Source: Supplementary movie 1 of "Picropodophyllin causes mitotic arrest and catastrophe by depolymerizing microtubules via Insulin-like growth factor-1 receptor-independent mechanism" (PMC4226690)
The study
The authors treat human cancer cell lines, normal cells and tumour-bearing mice with picropodophyllin (PPP), an anticancer drug candidate known to suppress IGF-1 receptor signalling, and examine how it acts on the cell cycle.

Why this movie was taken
It follows living cells as they enter mitosis, with drug or with solvent only. The cells are U2OS (human osteosarcoma line) stably expressing GFP-Histone H2B (green, chromatin) and mCherry-alpha-tubulin (red, microtubules and free tubulin). Left panel: DMSO (solvent control). Right panel: PPP (0.5 µM is the study's usual dose; the movie legend gives none). Both were filmed after the addition. Each frame is a maximum intensity projection of a Z-stack with 1 µm spacing, from a widefield time-lapse microscope. Frames are 3 min apart; 14 frames span about 39 min. No clock is printed, the time between addition and the first frame is not stated, and there is no scale bar.

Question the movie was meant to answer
Do the chromosomes and microtubules of cells entering mitosis behave differently with PPP than with DMSO, and if so, how and when?

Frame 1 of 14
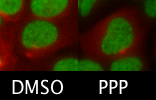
Both central cells are still before nuclear envelope breakdown, probably in late G2 or earliest prophase. H2B fills smooth-edged nuclei with only faintly mottled chromatin and no distinct chromosomes, and most tubulin remains in the cytoplasm, as expected while the envelope is a barrier. At this stage, the duplicated centrosomes of a human cell normally recruit γ-tubulin and nucleate denser microtubule asters, while the motor Eg5 drives them apart. Once the envelope breaks down, their microtubules capture kinetochores, build a bipolar spindle and align the chromosomes, and the spindle checkpoint delays anaphase until every kinetochore is attached.

The DMSO cell has two tubulin foci, one against the nuclear edge and one a short way into the cytoplasm, probably centrosomes beginning to separate. The PPP cell has one compact focus in a notch-like edge of its nucleus, which could be an unseparated pair or two centrosomes too close to resolve. Its nucleus is indented, but interphase U2OS nuclei vary, so neither difference is yet a drug effect. The cytoplasmic tubulin is hazy in both cells, and widefield blur hides individual microtubules, so polymer cannot be compared yet. The test is whether PPP, through IGF-1 receptor or another target, alters condensation, centrosome separation or spindle assembly.

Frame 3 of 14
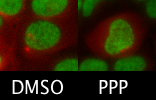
The DMSO cell is moving through prophase and the PPP cell is nearing the end of it, while the PPP centrosomes begin to separate. Their compact tubulin focus has resolved into two along the nuclear edge, already discernible at frame 2, so frame 1 showed a close pair and PPP has not blocked separation outright. The pair is only about 40% as far apart as the DMSO pair, whose foci have moved round the nucleus, one now overlying it and the other at its edge. Eg5 and nucleus-anchored dynein probably drive both movements, but the DMSO pair started further apart.

Between frames 2 and 3, tubulin over the PPP nucleus jumps from under half to about 80% of the level just outside it, while the DMSO nucleus stays at half. The PPP envelope is probably becoming permeable as breakdown begins. The cell's margin is also drawing in, and rounding could pile some cytoplasm above and below the nucleus in this projection. Chromatin is slightly more granular in the PPP cell, without distinct chromosomes. The PPP cell may therefore be entering prometaphase with poorly separated poles, which many normal cells do and then correct.

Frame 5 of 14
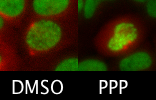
The two cells lose their nuclear envelopes about 6 minutes apart, with their centrosomes in opposite states. In the PPP cell, tubulin floods the nuclear region by frame 4 and leaves no shadow of the nucleus, so breakdown is probably complete and prometaphase begins with the foci still close together. In DMSO, tubulin stays excluded through frame 4 and matches the level outside the nucleus only at frame 5, so the envelope is just giving way. The gap between its foci has doubled since frame 3 as the upper one travels to the nuclear edge. When tubulin first enters each nucleus, the DMSO poles are therefore nearly five times as far apart as the PPP poles were.

In the PPP cell, chromatin has condensed into a brighter, clumped mass with a knobbly outline, and the cell has rounded further. Its foci have grown stronger but hardly moved apart. Condensation and tubulin accumulation at the centrosomes therefore proceed; the outward push between poles may be weak. PPP is a stereoisomer of podophyllotoxin, which binds tubulin at the colchicine site (PMC4426677), so impaired microtubules are a plausible cause, but late separation remains possible.

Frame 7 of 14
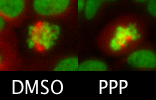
The DMSO cell starts a bipolar spindle within one 3-minute step, whereas the PPP cell, about 6 minutes ahead in envelope breakdown, gathers tubulin into a short array around closely spaced poles. In DMSO, tubulin already fills the nuclear region by frame 6 although the chromatin keeps a smooth outline, so the envelope has opened before the chromatin breaks into separate chromosome clumps at frame 7. The tubulin foci then enlarge sharply, move slightly inward from opposite sides, and tubulin spans the region between them. The cytoplasm around the chromosomes loses about half its tubulin signal while a neighbouring cell dims only slightly, consistent with soluble tubulin being recruited into polymer.

In PPP, chromosome arms now project from a ragged mass, so condensation continues. The foci brighten, sink into its concave side and edge apart, but their spacing remains about 40% of that in DMSO. A dense tubulin patch now spreads from them over the chromosomes, so microtubules are probably assembling, yet the patch stays short and the cytoplasm keeps its tubulin. That would fit restricted microtubule growth, although rounding and expression differences could also brighten the cytoplasm. Microtubules may still be pulling chromosomes and poles together while pushing the poles apart only weakly.

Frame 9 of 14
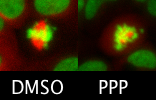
The DMSO cell turns its early spindle into a robust bipolar one and brings most chromosomes to its equator within 6 minutes, while the PPP cell's tubulin array stays short and aligns nothing. In DMSO, the polar foci broaden into two dense half-spindles with little change in length, so microtubules are mainly being added and bundled. Kinetochore attachment, motors and chromosome-arm ejection forces probably drive the congression. A chromosome cluster left outside at frame 8 lies closer by frame 9, but that one and a few near the poles remain unaligned, so this is late prometaphase.

In PPP, which opened its envelope earlier, the foci become as bright as spindle poles but their spacing barely grows, at under half the DMSO distance. The dense tubulin around them covers a smaller area than the DMSO spindle, and the cytoplasm keeps its tubulin instead of being depleted. The chromosomes regroup into a rounder mass around this array, with one small piece detached, and form no plate. Reduced microtubule assembly with poor outward push fits this better than simply late separation, though a pole axis tilted in depth would look short in this projection.

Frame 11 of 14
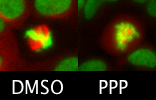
The DMSO cell nearly completes alignment, reaching metaphase or close to it about 18 minutes after its envelope began to open. Its chromosomes tighten into a band between two dense half-spindles, and the outlying cluster seen at frame 9 has joined them. A faint piece of chromatin beside the lower pole is probably still unaligned, which would be enough to keep the spindle checkpoint active. Poles and plate turn together by roughly 25°, so the spindle is moving as one unit, probably pulled through astral microtubules by cortical dynein.

The PPP cell makes no comparable progress: its foci stay bright but close, the tubulin between them does not lengthen, and the chromosomes remain a mass around them, without a plate. The detached piece does return, first joined by a thin strand at frame 10 and then merged by frame 11. Some microtubules therefore probably still capture chromosomes and pull them poleward, although recoil of a stretched arm could look similar. This fits reduced rather than absent microtubule assembly, with too little outward force to establish a normal bipolar spindle.

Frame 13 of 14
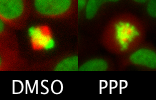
The DMSO cell completes its visible alignment and holds at metaphase, while the PPP cell remains in a prometaphase-like state. In DMSO, the faint chromatin beside the lower pole merges with the plate's edge by frame 12, and the plate straightens across the spindle. By frame 13 the chromatin overlaps more of both half-spindles, but no gap opens and the poles do not move apart, so this is probably a slight tilt rather than anaphase. Final kinetochore attachments may still be maturing about 24 minutes after its envelope began to open.

The PPP cell has been in mitosis for longer, yet its two foci stay close together inside a lumpy chromosome mass whose arms point outward. Blocking Eg5 alone also leaves human cells monopolar (PMC9393730), so close poles do not by themselves identify the fault. The foci here are bright, and dense tubulin surrounds them; what favours reduced microtubule assembly is the array's small extent and the tubulin that persists in the cytoplasm. The spindle checkpoint is probably active, but with DMSO not yet in anaphase, this movie cannot show an abnormal arrest.

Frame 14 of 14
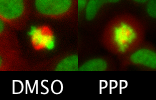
The DMSO cell still holds its plate between two dense half-spindles about 27 minutes after its envelope began to open. Its poles have not moved apart and no sister masses separate, which supports reading the broadening at frame 13 as tilt rather than anaphase. One plate end has frayed into projecting arms, probably from tilt or chromosome oscillation.

The PPP cell, about 33 minutes past the start of its own envelope opening, still has no plate. One projecting arm draws in, so the mass rearranges while its two foci keep the same short spacing inside a compact tubulin array, in a cytoplasm still rich in tubulin.

In this pair, then, PPP spares condensation, probable envelope breakdown and initial centrosome separation, but the poles stay close from envelope breakdown onward and the cell fails to build a robust bipolar spindle and align its chromosomes. Reduced microtubule assembly explains this best, though failure of the outward push alone is not excluded. With one cell per condition and no anaphase in either, the movie cannot establish a lasting arrest, or whether PPP acts on tubulin directly or through IGF-1 receptor.

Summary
A cell entering mitosis condenses its chromosomes, opens its nuclear envelope and turns soluble tubulin into a spindle that pushes the poles apart and aligns the chromosomes. Both cells begin before envelope breakdown (0 min).

The DMSO cell moves its centrosomes well apart by 12 min, as tubulin first enters its still smooth-edged nucleus. Its envelope is probably open by 15 min, and the spindle is already forming by 18 min. By 24 min it has two dense half-spindles with most chromosomes at the equator. The spindle turns about 25° by 30 min, and the cell holds at or near metaphase until 39 min.

The PPP cell resolves a close centrosome pair by 3–6 min. Tubulin enters its nucleus at 6 min and fills it by 9 min, about 6 min earlier than in DMSO. Its foci move apart only slightly, level off by 21 min at under half the DMSO spacing, and brighten within a short, dense tubulin array. Its cytoplasm keeps its tubulin. The chromosomes gather around the array without forming a plate by 39 min. Neither cell enters anaphase.

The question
Yes, these two cells differ. Chromosomes condense in both, but only the DMSO cell builds a robust bipolar spindle and a plate (frames 7, 9, 11 and 14). The PPP cell keeps two close foci inside an unaligned chromosome mass (frames 9–14). The difference shows by envelope breakdown: when tubulin first enters the nucleus, the PPP poles are about one-fifth as far apart as the DMSO poles (frame 3 against frame 5), although they also started closer.

The movie answers partly. The contrast is clear, and reduced microtubule assembly explains it best. Another movie of the study supports this: when added to metaphase cells held with MG132, PPP disperses spindle tubulin into the cytoplasm within 9–18 min, resembling nocodazole, while the spindle persists with the Eg5 inhibitor STLC or DMSO. But there is one cell per condition, and a spindle tilted in depth could shorten the apparent spacing. Without a DMSO anaphase, lasting arrest is unproven, and this movie does not test PPP's molecular target.

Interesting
1. DMSO cytoplasm loses over half its tubulin signal as its spindle forms (frames 5–9), while PPP cytoplasm stays nearly constant. PPP may keep tubulin unpolymerised. Moderately confident, because rounding and expression differ between cells. Test by measuring spindle-to-cytoplasm tubulin in 3D across many cells, and by adding PPP to purified tubulin.

2. The PPP cell still builds a compact, dense tubulin array, and its detached chromatin rejoins the mass by frame 11. Short microtubules may capture chromosomes and pull inward when too few push the poles outward. Low confidence, because a stretched arm could simply recoil. Test with kinetochore and EB3 markers, comparing PPP with low-dose nocodazole and an Eg5 inhibitor.

3. The PPP cell loses its envelope before its centrosomes separate widely; the DMSO cell separates them first. PPP might weaken prophase separation, but normal cells use both routes, so confidence is low. Test by scoring centrosome distance at envelope breakdown in many cells, and by washing PPP out to see whether the poles recover.

